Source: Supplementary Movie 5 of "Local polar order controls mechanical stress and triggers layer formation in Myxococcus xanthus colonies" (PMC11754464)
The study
M. xanthus is a rod-shaped soil bacterium that glides on surfaces and reverses direction. Densely packed cells align, leaving point-like topological defects in the alignment: comet-like (+1/2) and triangular (-1/2). The authors measure cell orientation, velocity, polarity and force to ask what governs colony structure.

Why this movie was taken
It follows one small region chosen around a +1/2 defect; a companion movie follows another. Left: bright-field image of the cells; red labels mark +1/2 defects and blue labels -1/2 defects. The dashed white circle (radius 12 µm) is the measured region. Right: total topological charge inside the circle (top) and change in cell volume ΔV in µm³ (bottom); full curves are always drawn, and the open circle marks the current frame. Time runs from -5 to 10 min, about 15 s per frame; t = 0 (dashed line) is the authors' reference time. Scale bar 10 µm. Cells do not grow or divide under these conditions. The strain is not stated for this movie (probably mglB::mVenus on agarose); no fluorescence is shown.

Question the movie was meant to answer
How do the cell arrangement, the defects and the amount of cell material inside the circle change over time, and are they related?

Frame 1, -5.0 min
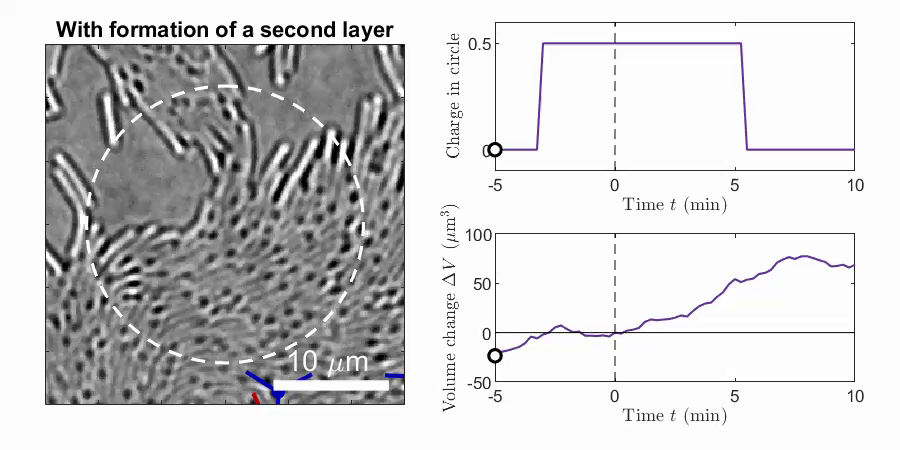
This is a thin colony of *Myxococcus xanthus*, flexible rods that crawl lengthwise over a surface. From other work, they move using pili that pull from the leading pole and adhesion complexes that drive gliding along the body, and they reverse when MglA and MglB swap poles (PMC3441718). Crowded rods align with their neighbours, and because they move both ways along a shared axis, the group behaves as an active nematic. Where alignment cannot be satisfied, defects form, and the unbalanced forces around a +1/2 defect could drive cells toward or away from it. Since these cells neither grow nor divide, ΔV should report net traffic across the circle, whether cells fill bare surface or climb onto others.

At present the cells form a mostly single, incomplete layer. They pack into curved, aligned streams through the lower part of the circle, with dark spots that are probably cell ends. Two bare gaps, separated by a tongue of looser cells, reach into the upper part and together leave about 15% of the circle (roughly 65 µm²) uncovered. The circle's net charge is zero; a -1/2 defect and part of a +1/2 label lie just outside. ΔV is about -23 µm³, probably some 10–20 cells' worth below t = 0, so early gains could simply close the gaps.

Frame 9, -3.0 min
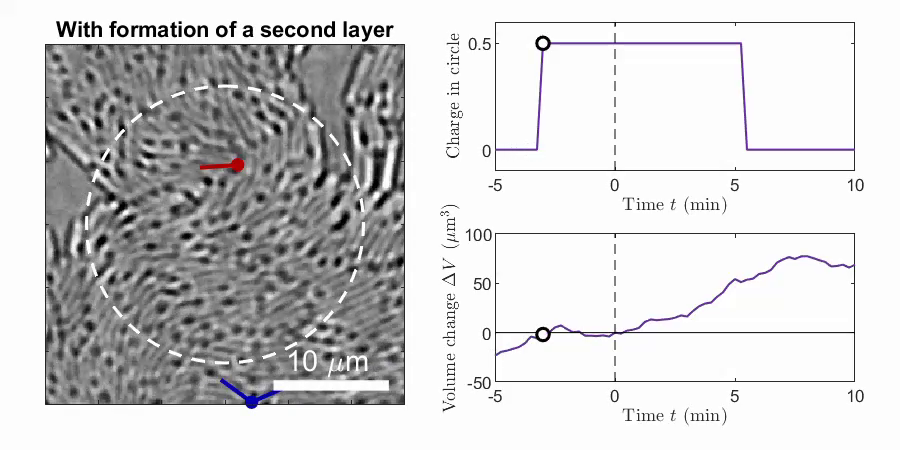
The colony closes the bare gaps inside the circle, and the streams that meet along the larger one leave a +1/2 defect in the cell alignment. Cells enter mainly from the loose side, first as flexed rods bordering the gap. By -3.2 min, only a few distinct rods mark the seam where the larger gap was, and the other gap has withdrawn beyond the circle. Cells probably advance by their own motility, with neighbours bending and aligning them on contact.

At -3.0 min, rods curve around a core in the upper half of the circle, the tail pointing toward the former gap, and the charge steps to +0.5. No -1/2 partner is marked inside, and the one below the circle was already there. A bare wedge of the same gap still lies just outside the circle, behind the tail. So the mismatch was probably carried by the gap's curved border and became a countable defect once cells filled its inner end, although detection may also fail beside bare surface.

ΔV rises by about 20 µm³ to just below zero. Spread over the roughly 65 µm² that was covered, that is a mean height near 0.3 µm, about one loosely packed cell layer. This supports the earlier expectation: the gain is filling so far, with no clear second layer.

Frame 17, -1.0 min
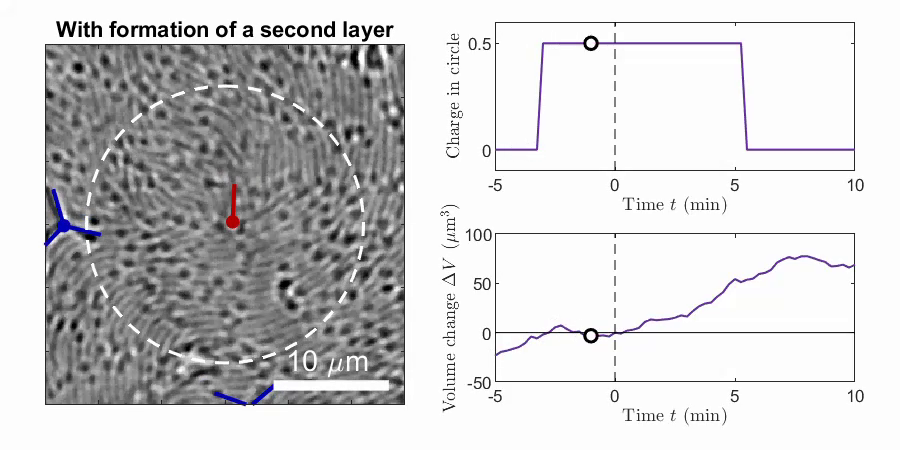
The colony finishes covering the surface around the circle, and the +1/2 defect travels through the packed cells without yet gathering material. Rods fill the two bare patches still outside the circle. The one on the left is the outer end of the gap whose inner end left the +1/2 defect. As it narrows to a small wedge, a -1/2 defect appears there at about -2.0 min and persists. The two defects may therefore be the balanced pair that this gap's border carried, counted about a minute apart because its two ends filled at different times.

The +1/2 core moves about 5 µm to near the circle's centre while its tail swings by roughly a quarter turn. It advances mostly head-first, as expected if cells push along their shared axis (an extensile active nematic). The core is a pattern that different cells pass through, and its arrival at the centre probably reflects how the region was chosen.

ΔV rises briefly to about +6 µm³, then settles just below zero, so inflow and outflow nearly balance. No second layer is evident around the defect, and two minutes of +0.5 charge have not by themselves produced sustained accumulation. A few bright spots appear at the circle's lower edge from -1.5 min, where cells were already packed, probably from a few tilted or overlapping rods.

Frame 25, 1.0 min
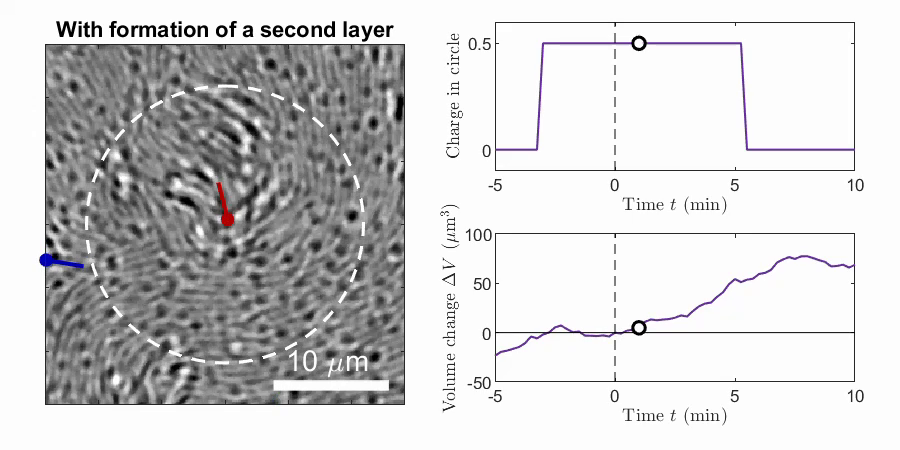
The colony begins to stack cells around the +1/2 defect, mostly on its tail side. Until about t = 0 there is only a small bright spot beside the core and a few faint streaks. By 0.2 min scattered high-contrast rods appear in the upper half of the circle, and by 1.0 min they form a patch roughly 10 µm across reaching the core. In bright field, such contrast fits rods lying over neighbours or tilted out of the layer, so t = 0 probably marks second-layer onset. From about -0.8 min a separate high-contrast patch stands just outside the circle's lower edge, on ground that was already covered, so stacking here is not confined to this defect.

The core slips about 2.6 µm head-first by -0.5 min, then holds within about 1 µm until 0.8 min, while the -1/2 defect on the left drifts away. Cells driven toward a slowed core probably compress until some are squeezed upward. At 1.0 min the mark jumps about 2.7 µm tailward into the patch, which overlapping cells confusing the orientation measurement could explain better than real travel.

ΔV rises only about 8 µm³, less than a full layer over that patch would need, so some stacked cells probably came from the layer below. Charge stays +0.5, so stacking began about three minutes after the defect appeared.

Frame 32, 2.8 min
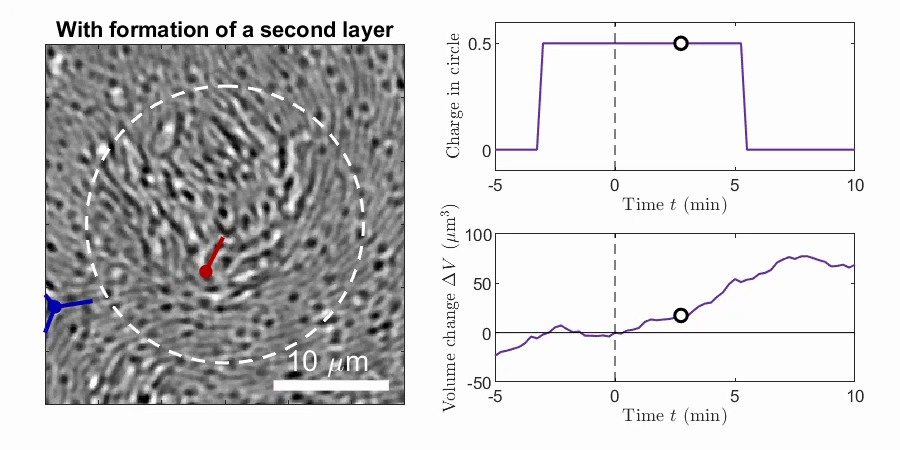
The second layer spreads across the upper half of the circle and past its middle, with the +1/2 defect at its advancing front. High-contrast rods, about 10 µm across at 1.0 min, now span roughly 17 µm, mostly on the tail side, while the layer ahead of the head stays nearly flat. Cells in the new layer probably glide outward over their neighbours as others are squeezed up.

By 1.2 min the +1/2 mark is back at the layer's leading tip, within about 0.5 µm of where it stood at 0.8 min, so its tailward jump was momentary and the core was still dwelling. It stays within about 1 µm until 2.2 min, then advances about 1.7 µm obliquely head-first, only about 2 µm in all since 0.8 min. Because overlapping cells confuse orientation measurement, the mark may partly follow the layer's edge.

ΔV climbs only about 12 µm³, with a plateau near 1.5–2.2 min, far less than a full layer over the added area. The upper layer is therefore probably sparse, or partly built from cells already inside, so its spread outpaces net inflow. The -1/2 defect stays outside, leaving the charge at +0.5.

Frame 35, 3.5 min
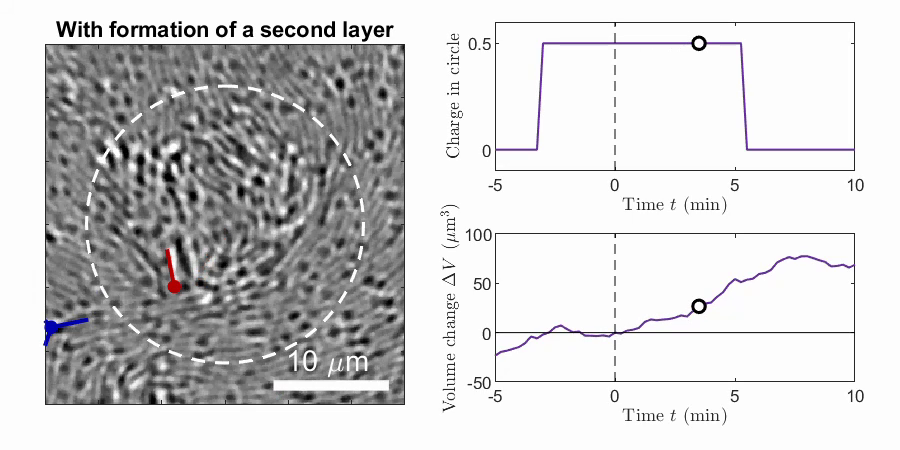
Net inflow quickens while the second layer mostly holds its front and pushes out one bundle of rods. By 3.5 min this bundle of straight, high-contrast rods, nearest the +1/2 defect, points head-on at the flat cells ahead, which lie nearly crosswise to it. Those rods are probably gliding lengthwise out over their neighbours. Elsewhere the layer grows only modestly: high-contrast cells cover a little more than half of the circle throughout, gaining slightly toward both sides.

The +1/2 mark creeps about 1 µm until 3.2 min, then shifts about 2 µm obliquely forward in 15 s to the bundle's tip, and its tail swings by roughly 35°. Such a jump fits the mark being reassigned to the leading rods better than the original core travelling, which strengthens the earlier caution about overlapping cells.

After pausing until 3.0 min, ΔV gains about 10 µm³ in 30 s, well above the earlier average rate. More material without much more area fits imported cells now thickening or packing the upper layer, although the two measures need not change in step. The -1/2 defect remains outside and charge stays +0.5.

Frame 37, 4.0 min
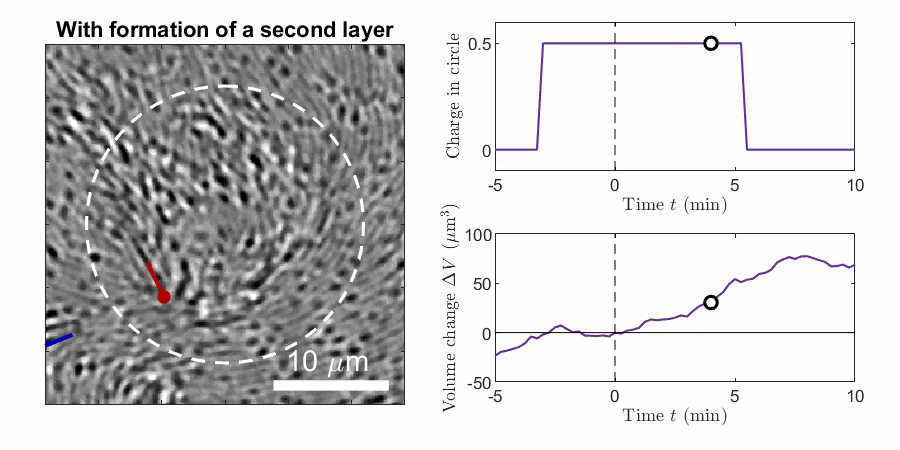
The second layer keeps expanding, but its front creeps rather than surges. The straight bundle that led at 3.5 min loses its order within 15 s, leaving short, uneven rods at the edge. Its cells probably fanned out, reversed or settled among the crosswise cells ahead, so no single raft seems to drive the advance. The +1/2 mark moves only about 1.3 µm with this edge while its tail swings one way and then back, as expected where overlapping cells blur the orientation.

High-contrast rods now also extend past the circle's edge on the upper left, so the stack is probably outgrowing the measured region. Near the circle's centre, a smooth patch several micrometres across becomes clearer within the stack. Upper cells may have packed evenly there, or left the lower layer exposed; contrast alone cannot decide.

ΔV gains only about 4 µm³, slower than the preceding burst, so inflow is pulsed. Charge stays +0.5 as the -1/2 core leaves the view.

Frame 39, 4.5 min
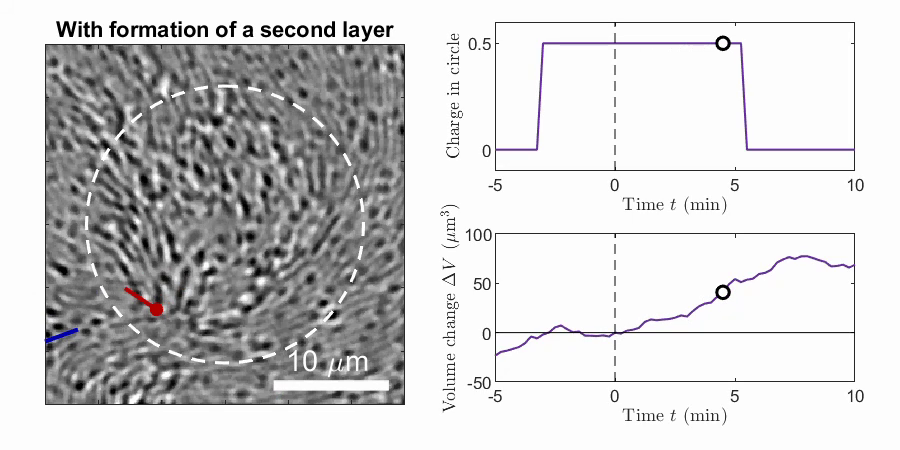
The stack takes in cells and fills more of the circle, spreading along its flanks rather than at its tip. High-contrast rods go from a little over half of the circle to about 70% of it, mainly down the left flank and in the lower part, while the front edge near the defect gains only about 1 µm. ΔV rises by about 10 µm³, in two similar steps, to roughly 40 µm³, as much as in 3.0–3.5 min, so new area and new material now increase together.

By 4.5 min the rods on the stack's left flank look longer and more parallel, converging on the +1/2 core, where they were more mottled before. Upper cells are probably aligning with one another as they crowd; the flat layer beyond the stack keeps its contrast, so a change of focus is unlikely. The smooth patch near the centre persists, so it is not flicker, but its layering remains unresolved.

The +1/2 mark shifts about 1.3 µm outward, ending about 2.5 µm from the circle's edge. Its tail swings about 25° within 15 s and then nearly holds, now pointing into the left flank's rods, so it probably reads the stack's own alignment. Charge remains +0.5.

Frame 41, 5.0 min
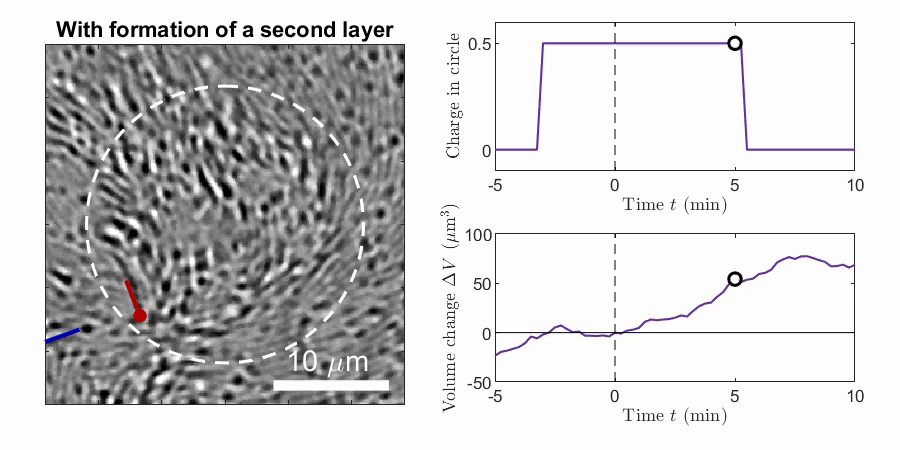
The stack spreads well beyond the measured region and takes in cells faster than in any half-minute so far, even as the +1/2 defect drifts toward its margin. ΔV rises about 13 µm³, to roughly 54 µm³, which is probably some 7–13 cells' worth. High-contrast rods cover most of the upper-left surroundings, where less than half was covered at 4.5 min, and they brighten in the older patch below the circle. ΔV therefore counts only part of the new material. Rods also stand out along both flanks, including a tight cluster on the left, where cells may be tilting or piling up. The orderly left-flank rods seen at 4.5 min break into shorter, mottled ones, so that alignment was brief.

The smooth area near the centre widens, and another clears to its upper right. Growing smooth areas during strong inflow favour an evenly packed upper layer over exposed lower cells, although cells could also be moving out to the flanks.

The +1/2 mark moves about 1.5 µm outward, to just over 1 µm from the circle's edge, as its tail swings about 35°. The -1/2 core briefly reappears some 8 µm away, so it was lingering at the view's edge rather than leaving for good as I implied. Charge is still +0.5.

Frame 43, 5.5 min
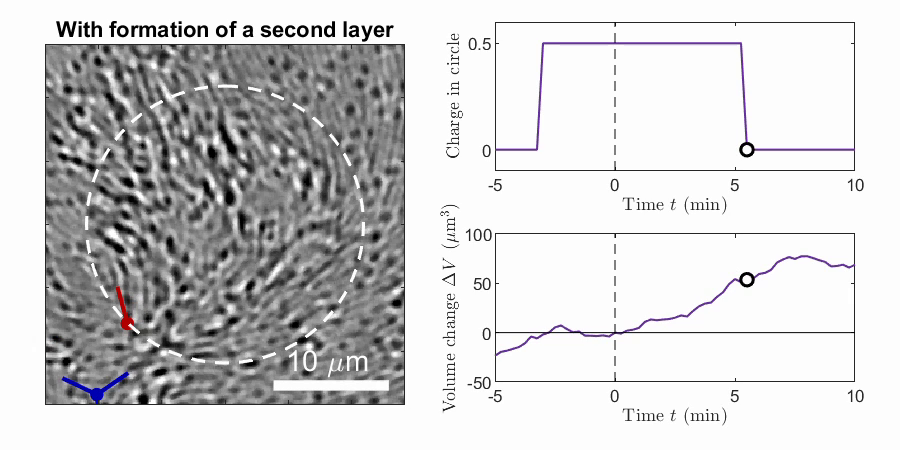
The +1/2 defect leaves the measured region while the stack stays behind. The core moves about 1.3 µm, mostly sideways to its own axis, and sits on the circle's edge at 5.5 min, when the net charge falls from +0.5 to 0. Sideways motion is not what self-propulsion predicts, so the mark is probably following the stack's spreading edge or reorienting rods. The defect crossed the boundary and was not annihilated: its mark survives, and the nearest -1/2 is still about 7 µm away. At 5.2 min two -1/2 defects are marked near the view's edge, the earlier one and a newcomer below it; by 5.5 min only the newcomer remains in view, so pairing out there is unclear.

Net inflow pauses. ΔV dips to about 51 µm³ and recovers to about 53, so losing the charge does not empty the stack. Cells already overlapping probably remain through their own adhesion and crowding, though half a minute is a short test.

High-contrast rods persist in the upper half and left flank, but the tight left cluster loosens and the smooth area near the centre becomes more textured, so its even packing was probably temporary. Nearer the defect, rods form longer, curved streams, suggesting cells are realigning behind it.

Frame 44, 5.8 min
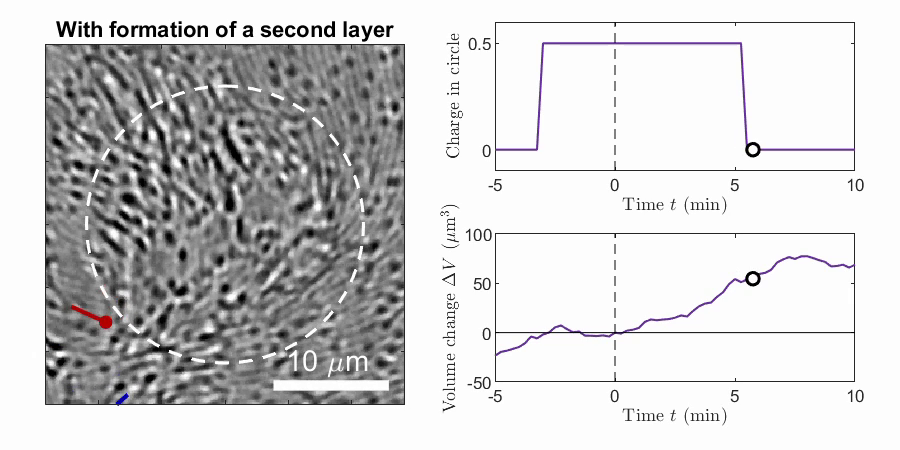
The stack holds its cells while the +1/2 defect moves clear of the measured region, so the pause in net inflow continues. ΔV rises only about 1 µm³, to roughly 54 µm³, and charge stays at 0. High-contrast rods still fill the upper half and left flank, supporting the view that overlapping cells do not need the defect inside the circle to stay stacked, at least briefly.

The +1/2 mark shifts about 2 µm outward in 15 s while its tail swings by roughly 50°, so it moved sideways or tail-first rather than head-first. That probably reflects local rods reorienting, or the mark being reassigned, more than steady self-propulsion. The -1/2 core slips out of view, but its remaining arm suggests that it moved away, giving no sign of pairing.

The curved streams I read as realignment behind the defect break into short, dark spots and smoother patches, so that order was short-lived. The spots are probably cell ends or tilted rods.

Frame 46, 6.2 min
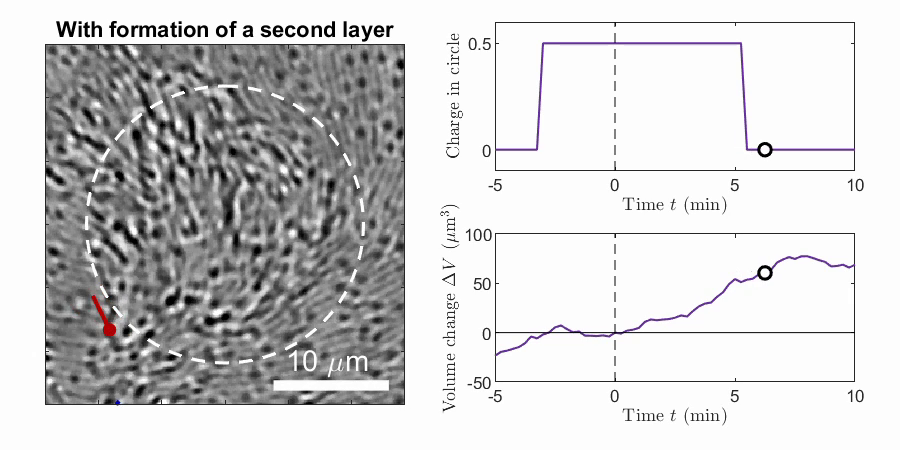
The stack starts taking in cells again although the +1/2 defect is still outside the measured region. ΔV rises about 6 µm³, to roughly 60 µm³, mostly in the first 15 s, while charge stays at 0. Enclosed charge therefore does not set the inflow from moment to moment. The defect's flow could still matter, because its core lies only 1-2 µm beyond the boundary with its tail running alongside it. Motility and crowding within the stack are an alternative.

The smooth areas near the centre and to its upper right fill with short, mottled rods, so the upper layer is becoming more evenly textured. Cells probably spread into these areas, although tilting could raise their contrast too. A pair of rods near the centre barely moves, so some cells stay put while neighbours rearrange.

The +1/2 tail swings back about 40° within 15 s and then holds, so the outward jump I described at 5.8 min was probably a brief shift in local orientation or detection.

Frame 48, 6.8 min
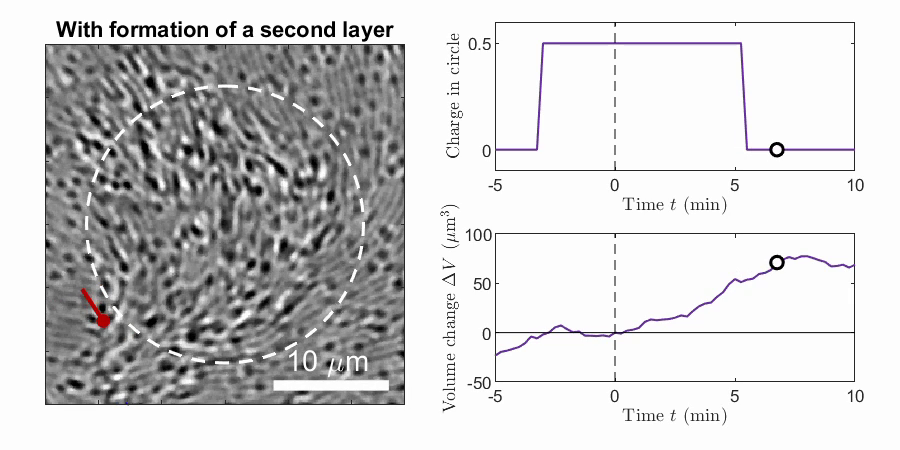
The stack takes in cells at close to its fastest rate so far, with no net charge inside the circle. ΔV rises about 10 µm³, to roughly 71 µm³, and most of that comes in the last 15 s, so inflow is still pulsed. This strengthens the view that an established stack can keep gaining cells without enclosing the defect, although the +1/2 core is still only about 1.6 µm outside and could help drive flow.

The lower part of the circle, which was flatter, gains more short, high-contrast rods by 6.8 min, while those on the left flank lose contrast. Upper cells are probably spreading or shifting toward the lower edge, although tilting could look similar. The pair near the centre hardly moves but fades, and a smooth patch remains beside it, so I overstated how evenly the layer had filled.

The +1/2 core slides about 1 µm along the boundary while its tail swings about 35° and mostly returns, probably reflecting local jostling or uncertain orientation.

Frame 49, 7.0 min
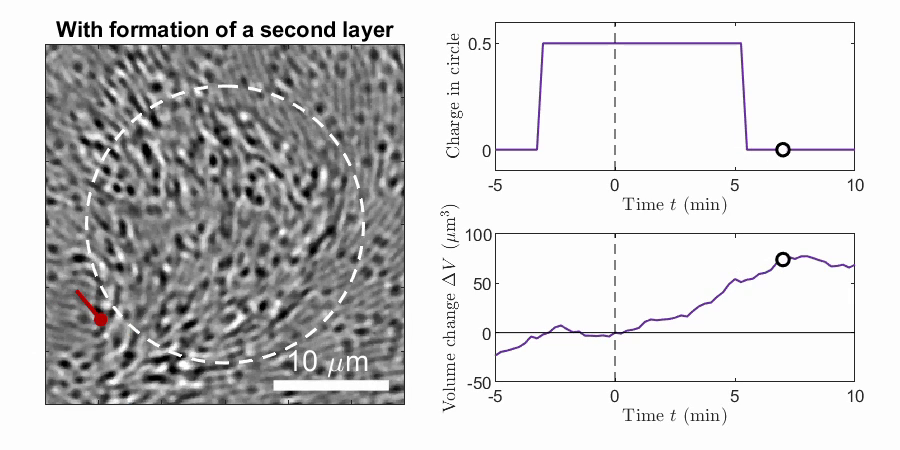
High-contrast rods gather just beyond the lower edge of the measured region while net inflow slows. Within 15 s, elongated rods become prominent just outside the circle, about 6–10 µm ahead of the +1/2 core and roughly parallel to the boundary, with contrast about half as strong again as at 6.8 min. Because the lower part of the circle was already gaining such rods, upper cells may have glided out over the neighbouring layer. However, a separate high-contrast patch has stood in this area since before t = 0, so it could simply be restacking or shifting toward the circle, and one frame cannot show which.

ΔV rises only about 4 µm³, to roughly 74 µm³, less than in the preceding 15 s. Cells overlapping outside the circle are not counted, so outward spread could hold ΔV down even if the stack as a whole keeps growing.

Inside, rods on the right flank look longer and line up along its curve, while a smooth patch persists left of centre. The +1/2 core and tail barely move, and charge stays at 0.

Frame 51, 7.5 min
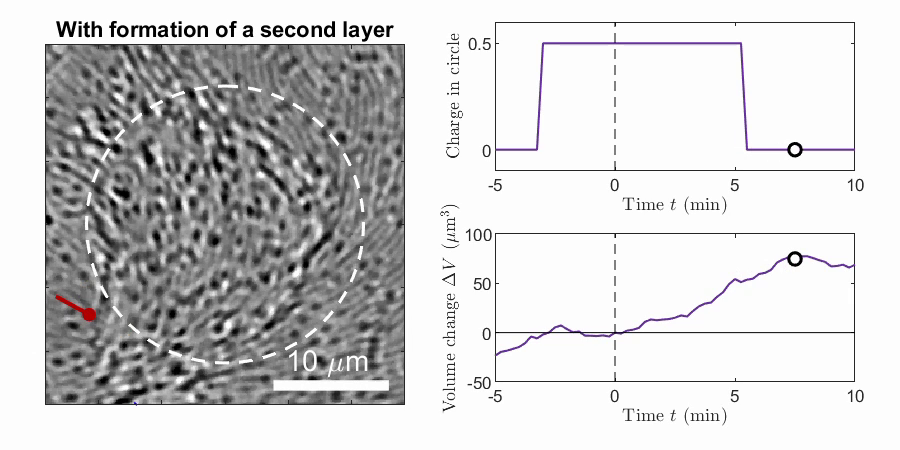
The stack has nearly stopped gaining cells, with inflow and outflow almost balanced. ΔV rises by about 2 µm³ in 15 s, then slips back to roughly 75 µm³, close to where it began. As cells neither grow nor divide, the stack has probably reached a temporary balance between arriving and departing cells, although earlier pauses were followed by new pulses.

The high-contrast rods just outside the lower edge stay clumped at 7.2 min and lose about half of their sudden gain in contrast by 7.5 min, yet remain more prominent than at 6.8 min. Some probably settled into or dispersed among neighbours while others stayed stacked. Inside, short rods now occupy much of the smooth patch left of centre, while longer rods still follow the right flank.

The +1/2 core shifts one way and then back, ending about 2 µm outside, and its tail swings about 35° before partly returning. Arms of a -1/2 defect appear at the view's edge, then almost vanish; its core stays out of view, so pairing cannot be judged.

